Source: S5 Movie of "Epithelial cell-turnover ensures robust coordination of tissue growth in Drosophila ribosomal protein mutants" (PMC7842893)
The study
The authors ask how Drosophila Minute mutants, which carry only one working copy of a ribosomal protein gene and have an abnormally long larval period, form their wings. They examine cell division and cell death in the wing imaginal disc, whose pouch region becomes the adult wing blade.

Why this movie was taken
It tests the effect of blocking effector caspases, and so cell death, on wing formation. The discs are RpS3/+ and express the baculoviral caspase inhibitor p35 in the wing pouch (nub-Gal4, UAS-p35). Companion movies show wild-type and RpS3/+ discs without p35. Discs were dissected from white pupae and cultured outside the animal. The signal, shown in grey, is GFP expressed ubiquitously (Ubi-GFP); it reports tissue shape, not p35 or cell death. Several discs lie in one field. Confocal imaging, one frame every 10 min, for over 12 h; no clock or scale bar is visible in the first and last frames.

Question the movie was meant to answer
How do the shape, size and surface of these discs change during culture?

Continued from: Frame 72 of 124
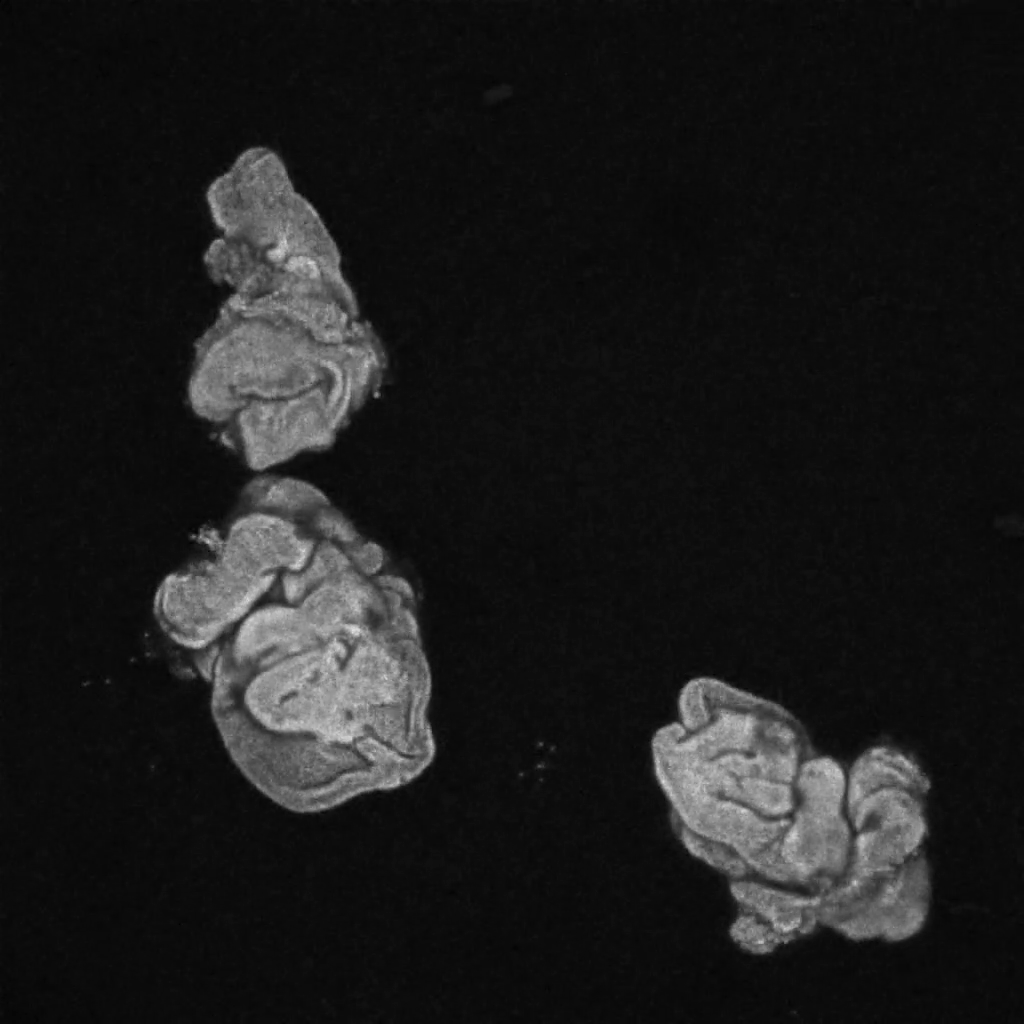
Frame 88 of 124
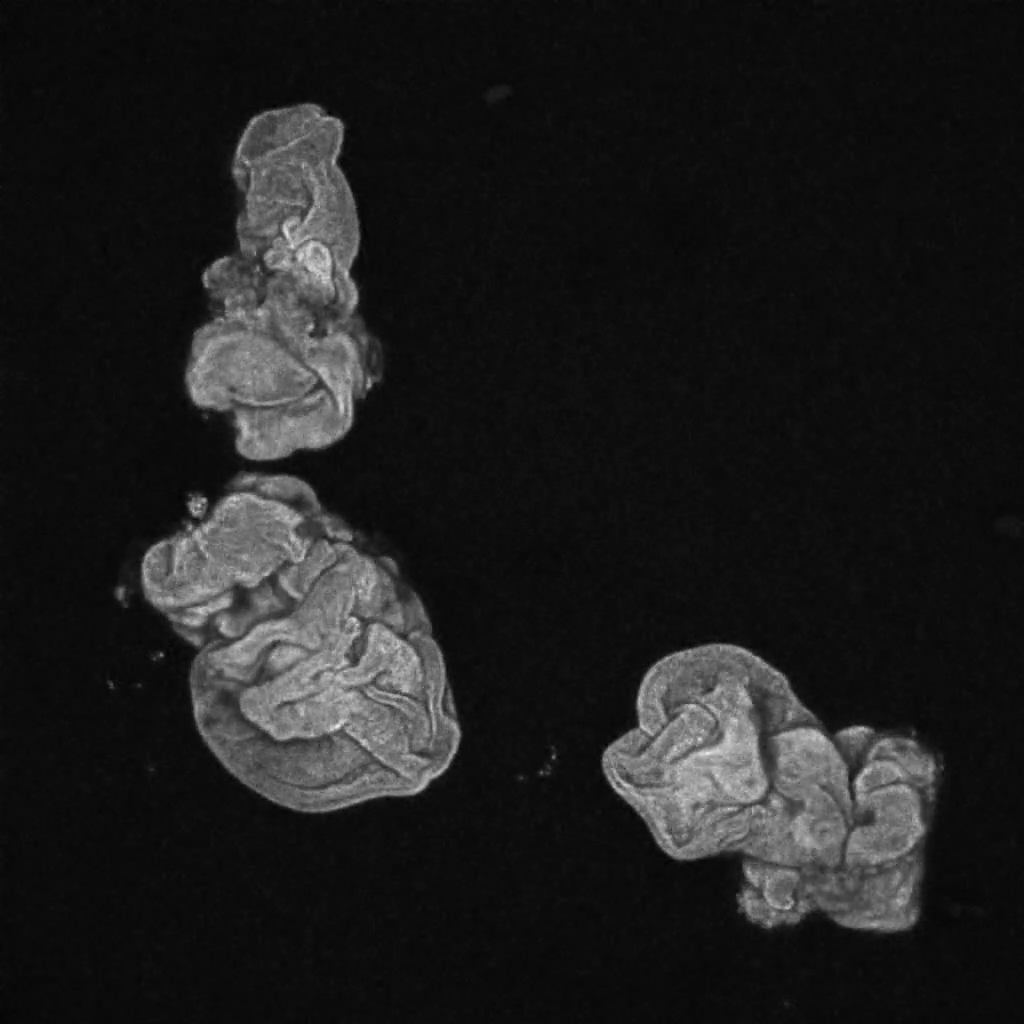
By about 14 h 30 min, the discs have moved from abrupt release to slow expansion, each gaining about 15-20% in projected area over 2 h 40 min. Their epithelia probably spread mainly as tall columnar cells shorten and flatten, which in normal wings follows matrix breakdown and expands the blade after eversion (PMC6035286); growth alone seems unlikely to act this fast. Because the creased tissue stays folded, the added area goes into bulges and pleats instead of a flat blade.

The long-notum disc shows this best. The curled rim of its pouch swells steadily into a broad rounded bulge, its angular tip pushes outward, and finer wrinkles appear between new ridges. The most advanced disc lengthens and widens a little while its internal creases sharpen into narrow pleats and its corner persists; its notum flattens and wrinkles. In the smoothest disc, the presumptive blade keeps extending into a longer, wider, thin-looking sheet, with a few bright folds gathering at its base, while the notum-end lobe becomes blunter but stays notched.

The two creased pouches thus remain misshapen with caspases blocked, although constrained folding in culture could contribute alongside undead cells; the third is forming something closer to a blade.

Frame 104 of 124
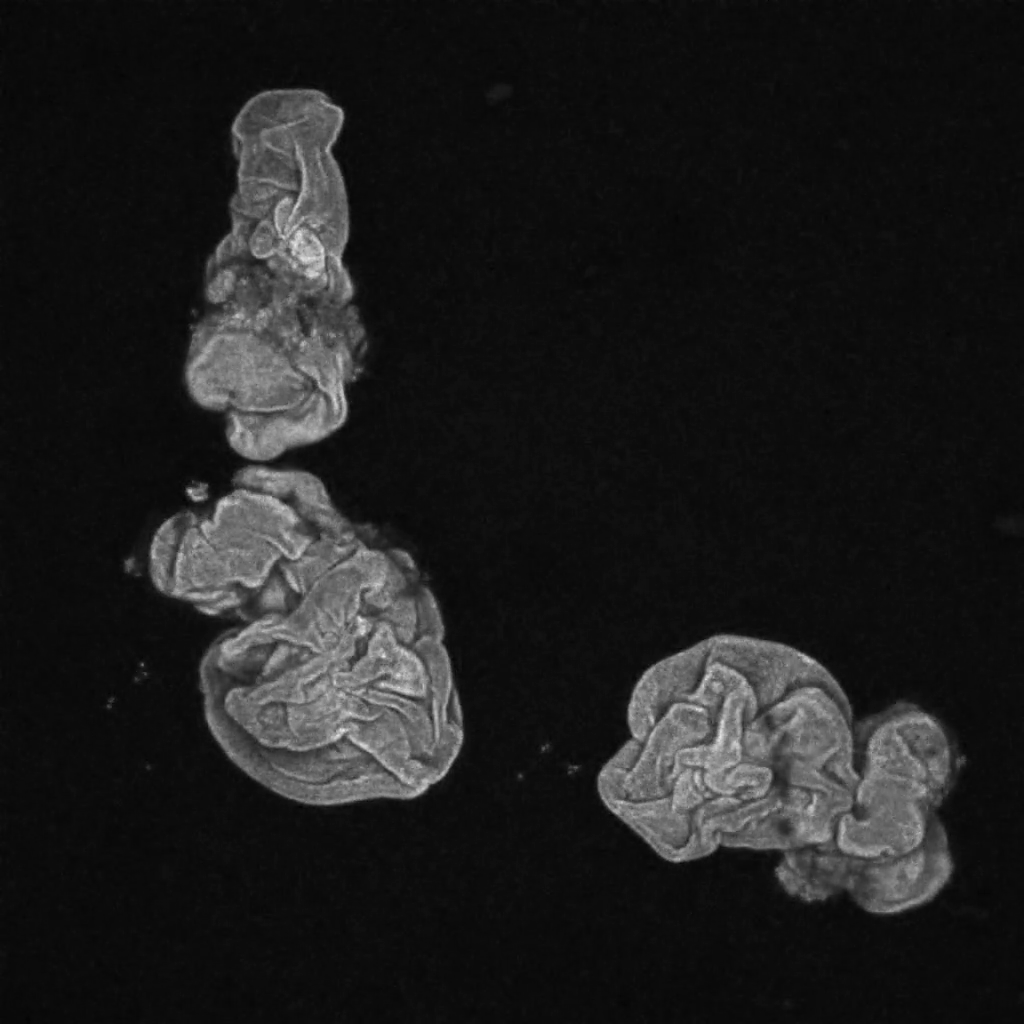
By about 17 h 10 min, spreading has largely stopped: the long-notum disc gains only about 8% in projected area, reached by about 16 h 30 min, and the other two hold theirs. Surface detail still increases. Finer wrinkles fit a thinning sheet, because a thinner epithelium bends more easily and buckles at shorter spacing when its expansion is constrained; a focal shift could add some of this detail.

The long-notum disc changes most. Its rounded bulge extends proximally until it arches over the hinge, while the smooth central pouch lobe narrows into a raised ridge edged by small pleats. Its notum lobes round up, losing their square edge. In the most advanced disc, pleats multiply and radiate across the pouch inside an outline that no longer grows. The smoothest disc still lengthens by about 5% without gaining area, so its presumptive blade narrows slightly as it extends, while the notum-end lobe loses its blunt corner.

With caspases blocked, eversion proceeds but in the two creased pouches the folds are not resolved. Ubi-GFP still cannot separate the effect of undead cells from overgrowth or constraint in culture.

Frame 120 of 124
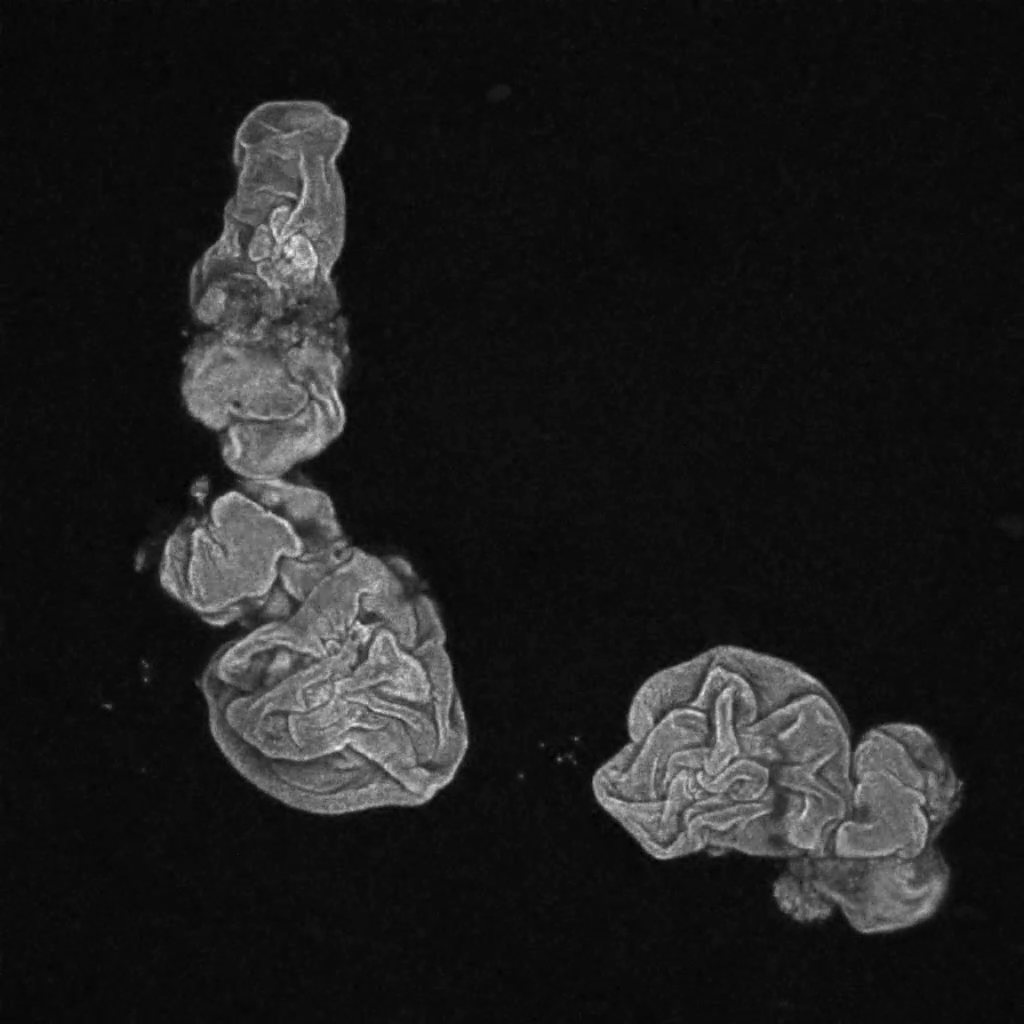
By about 19 h 50 min the discs are close to a stable shape, which in two of them is wrong for a wing. Tissue spreading has nearly stopped in the two creased pouches, whose outlines barely change while their folds tighten. In the long-notum disc, the pleats around the central ridge sharpen. In the most advanced disc, the radiating pleats only shift slightly. With the perimeter fixed, further thinning or local tension would deepen the creases rather than flatten the blade.

Notum tissue is still reshaping. The most advanced disc's main notum lobe slowly rounds up and its cleft deepens, while the long-notum disc's lower lobe extends and the ball of granular cells beside it, probably peripodial remnants, stands out more clearly.

In the smoothest disc, the dense notum-end lobe extends until it meets its neighbour, as the granular band between notum and presumptive blade tightens. The blade itself keeps its length and outline, and is the best-formed of the three. Caspase-blocked discs therefore vary in outcome.

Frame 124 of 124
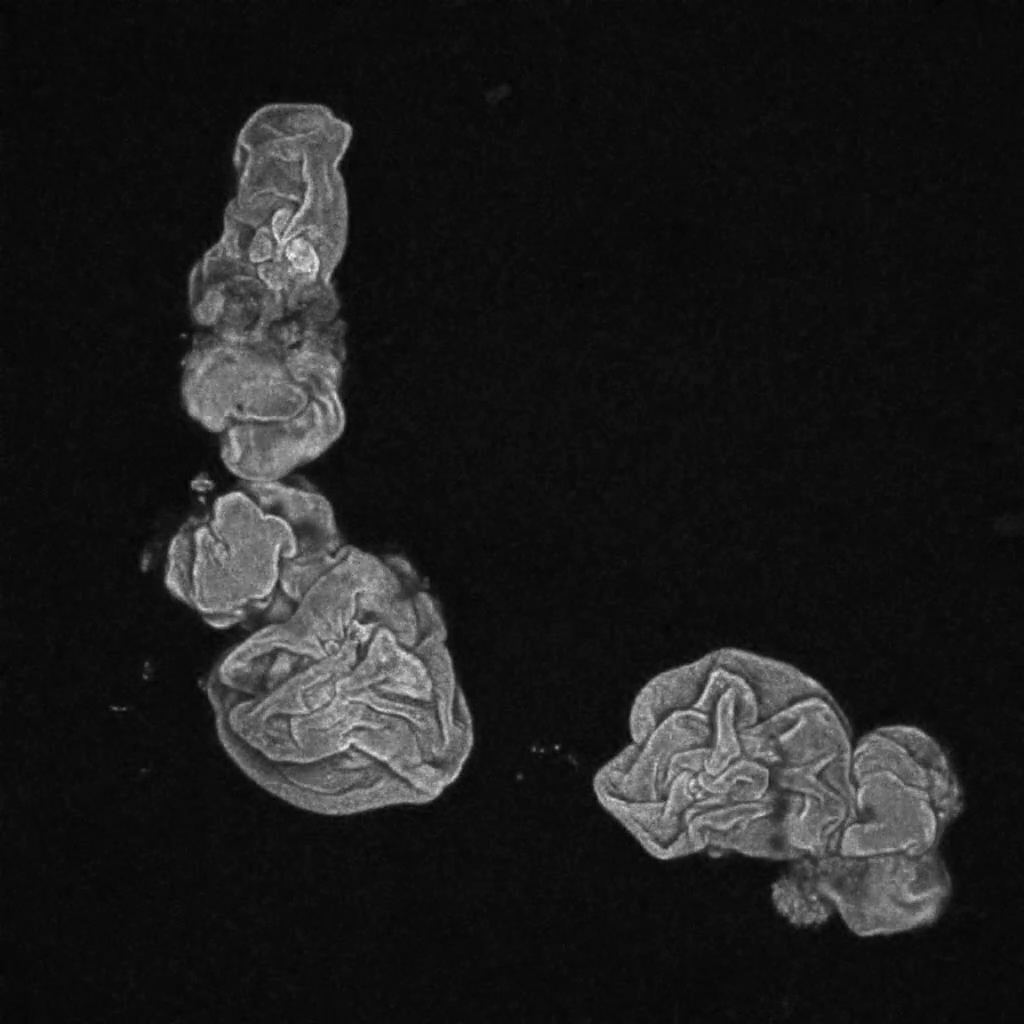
By about 20 h 30 min the creased pouches have reached a standstill, while notum tissue still rounds up. In the most advanced disc, the main notum lobe loses its angular corner over about 20 min and becomes scalloped, then narrows slightly away from the hinge. Residual contractile tension could do this, though a small change of section may contribute. Its pouch mostly shifts as a whole, its pleats keeping their pattern. The long-notum disc's notum lobe softens in outline beside an unchanged pouch. In the smoothest disc, the elongated blade-like end holds its shape, and the small petal-like folds at its base become more distinct.

The discs thus can evert with effector caspases inhibited in the pouch, but two end as broad, deeply wrinkled wings and one as a narrower, smoother but blunt one. Creases present before eversion persist in the former two, consistent with excess or uneven tissue that was never resolved. The companion RpS3/+ discs without p35 lack such creases at the start and form smooth, tapering blades in the same culture time, which points to the caspase block. Ubi-GFP cannot show whether undead cells are the cause; that needs cell-death markers.

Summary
A wing disc is an epithelial sac. At metamorphosis, myosin contraction in the peripodial layer helps to open and remove it, while the columnar layer reshapes itself actively (PMC6035286, PMC11637009). All three RpS3/+ discs with p35 in the pouch everted. They began compact, two with creased pouches and one smooth. Over the first 8 h 40 min to 10 h 20 min each shrank to just over half its starting projected area, probably under peripodial tension. Between about 8 h 40 min and 10 h 40 min each opened abruptly, in 10–20 min, leaving granular tissue, probably retracted peripodial cells, beside the freed tissue. This speed suggests release of stored tension, although active columnar shaping, rolling and focal shifts may contribute.

From then until about 15–16.5 h the epithelia spread slowly, probably as columnar cells flattened, and the creased pouches turned added area into bulges and pleats. By 20 h 30 min these two had stalled as broad, wrinkled structures. The third disc turned over as it everted, as a p35-free RpS3/+ disc also does, and formed a narrower, smoother extension, probably its blade. Blocking effector caspases in the pouch therefore did not prevent eversion, but two of three pouches failed to form a flat blade.

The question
The discs first shrink and round up (frames 1–53, to frame 63 in the slowest), open abruptly (53–65), then spread with finer surface wrinkles (to about 88–100) and nearly stop (104–124). Two pouches end broad, angular and deeply pleated; the third disc ends elongated and smoother (88, 124). Final projected area is about 75–90% of the start, but without a scale bar or depth this does not measure growth.

The companion movies supply the comparison. Three RpS3/+ discs and two wild-type discs without p35 start with pouches free of extra creases. The RpS3/+ discs shrink and open on a similar schedule (about 9 h), and both genotypes form smooth, tapering blades. The persistent creases and wrinkled blades thus go with p35 rather than with RpS3/+ or culture alone. The cause remains open: there are few discs, one p35 disc is mildly affected, and Ubi-GFP reports neither dying nor undead cells.

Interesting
1. Pouch creases present at the start precede a wrinkled outcome, whereas the smooth pouch's disc ends least wrinkled. The two creased discs also start about 30–40% larger in projected area than the RpS3/+ companions, and the smooth one about the same size, if magnification is equal. Excess or uneven tissue may therefore already be present before eversion. Confidence is moderate, with three discs. Scoring initial folds and area in many discs, with and without p35, alongside Dronc activity, JNK reporters and cell counts would test it.

2. Early opening does not mean early eversion. The most creased disc splits its notum by about 2 h 20 min, yet its pouch is released only around 9 h. Two RpS3/+ companions also bare a lobed notum by about 7 h, about 2 h before their pouches evert, so the delay does not require p35. Different peripodial regions may yield separately. I am moderately sure of the delay, less of its cause. Labelling peripodial cells and myosin, then laser-cutting the layer locally, would test it.

3. Notum lobes keep rounding and scalloping after the creased pouches stall (frames 120–124). Residual contractility may persist there, outside most of the p35 domain, or the detached notum may lack its normal thoracic attachments. Confidence is moderate for the motion, low for the cause. Myosin imaging, Rho-kinase inhibition and comparison with intact pupae would help.

